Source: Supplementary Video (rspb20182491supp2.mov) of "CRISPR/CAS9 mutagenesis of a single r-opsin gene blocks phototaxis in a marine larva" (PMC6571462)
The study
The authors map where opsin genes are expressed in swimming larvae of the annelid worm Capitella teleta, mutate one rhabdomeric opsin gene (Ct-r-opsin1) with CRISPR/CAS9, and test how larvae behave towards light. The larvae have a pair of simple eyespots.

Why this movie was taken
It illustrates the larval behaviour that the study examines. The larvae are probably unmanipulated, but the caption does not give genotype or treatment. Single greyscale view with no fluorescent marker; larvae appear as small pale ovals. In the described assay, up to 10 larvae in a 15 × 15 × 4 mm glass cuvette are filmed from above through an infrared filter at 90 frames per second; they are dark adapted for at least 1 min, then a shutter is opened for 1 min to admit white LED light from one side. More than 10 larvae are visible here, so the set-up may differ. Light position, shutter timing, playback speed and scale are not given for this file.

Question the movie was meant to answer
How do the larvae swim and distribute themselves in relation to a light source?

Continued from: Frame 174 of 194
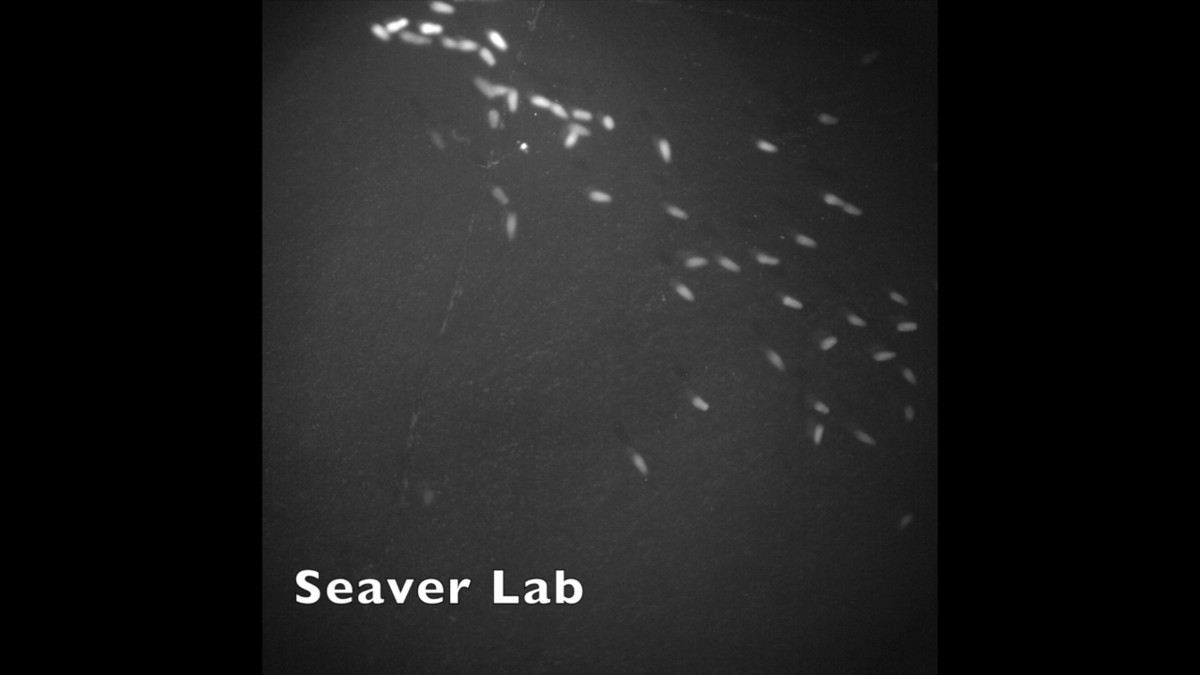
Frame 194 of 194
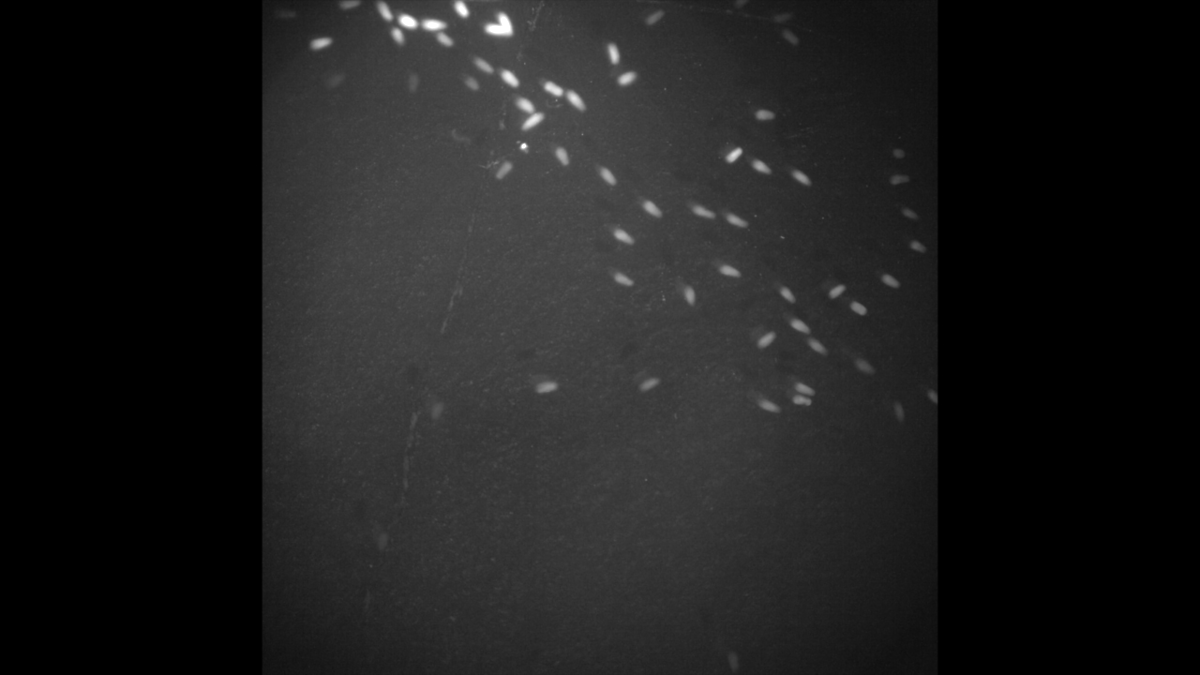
The larvae end the clip still streaming toward the same end, with about 60 now in view. Most of the second group has caught up and split, some filing into the leading crowd and one close pair peeling off together toward the margin. Several leaders pass out of view and others continue along the margin, so the crowd is sustained by turnover, not settlement.

Faint larvae also enter from the opposite dim region and advance toward that end, making a shared directional cue more likely than a local current or neighbour-following alone. Steering remains individual: two lone stragglers bend from diagonal to crossing courses, their bodies swinging as expected of helical ciliary swimming. The rear larva that had just turned meets two others, and the three then scarcely gain ground, so its correction stalls, perhaps through contact between them.

The population bias fits eyespot-guided phototaxis. However, shadows still fall ahead of many larvae, so some light reaches them from behind. Without the stimulus position or a dark or mutant comparison, the movie cannot establish attraction to light or a role for Ct-r-opsin1.

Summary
*Capitella* larvae swim with ciliary bands, rotating as they advance. From other work, each eyespot pairs a photoreceptor with shading pigment, so rotation probably lets the larva compare light from different directions and correct its course. Playback speed is unknown, so times are frame numbers. At frame 1, about 17 larvae were visible, many on the dim side. By frames 26–41 most were swimming, while a few slowed, turned or went against the majority. The bright patch began to shrink at about frame 35 and was gone by about frame 58, yet the main courses held and converged on one end of the field, with about nine in ten of the tracked larvae that were still short of that end getting nearer to it in every interval. Larvae near that end looked about three times as bright as those far from it and dimmed again beyond it, probably because they were more strongly lit there. By frame 148 nearly 50 larvae were visible, crowded toward that end, with leaders turning along the margin. At frame 194, about 60 were visible: recruits still streamed in while leaders left view, so the crowd was sustained by turnover, with no sign of settlement.

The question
The movie answers this partly. The larvae swim actively on individually corrected courses, most converge on one end, and they keep moving after arrival. Frames 71, 148 and 194 show the stream and the crowd best. Their brightening near that end suggests stronger light there, so the pattern fits positive phototaxis. However, the lamp's position is not shown, shadows fall ahead of many larvae, and the bright patch's loss produced no clear coordinated turn or slowing (frames 35–71). Walls, another shared cue or neighbour-following could contribute. Without a known stimulus onset, a dark control or a mutant comparison, the movie cannot establish attraction to light or a role for Ct-r-opsin1.

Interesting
1. Leaders turn along the margin and some angle back (frames 97–174). This could be wall-following, or a steering change as light reaches the eyespots from a new angle. The turning is clear; its cause is not. Move the lamp relative to the wall, or use a larger dish, and track the turns.

2. Headings persist while the bright patch fades (frames 35–58) and afterwards. Larvae may steer by light direction and ignore the brightness of the floor, or the patch may be light they cannot use. I am moderately sure of the persistence and unsure of the reason. Vary direction, intensity and wavelength separately, including infrared alone.

3. A minority oppose the stream or barely advance. One larva leaves the patch edge as the patch starts to fade, swims against the stream from about frame 33 to 160, then turns and gains a little on the end before stalling beside two others. Such larvae may differ in age, light adaptation or eyespot function, or may simply steer with more noise. The variation is clear and one larva's opposition is long-lasting; stable individual differences are a guess. Retest individually tracked larvae of known stage, with one or both eyespots ablated in some.

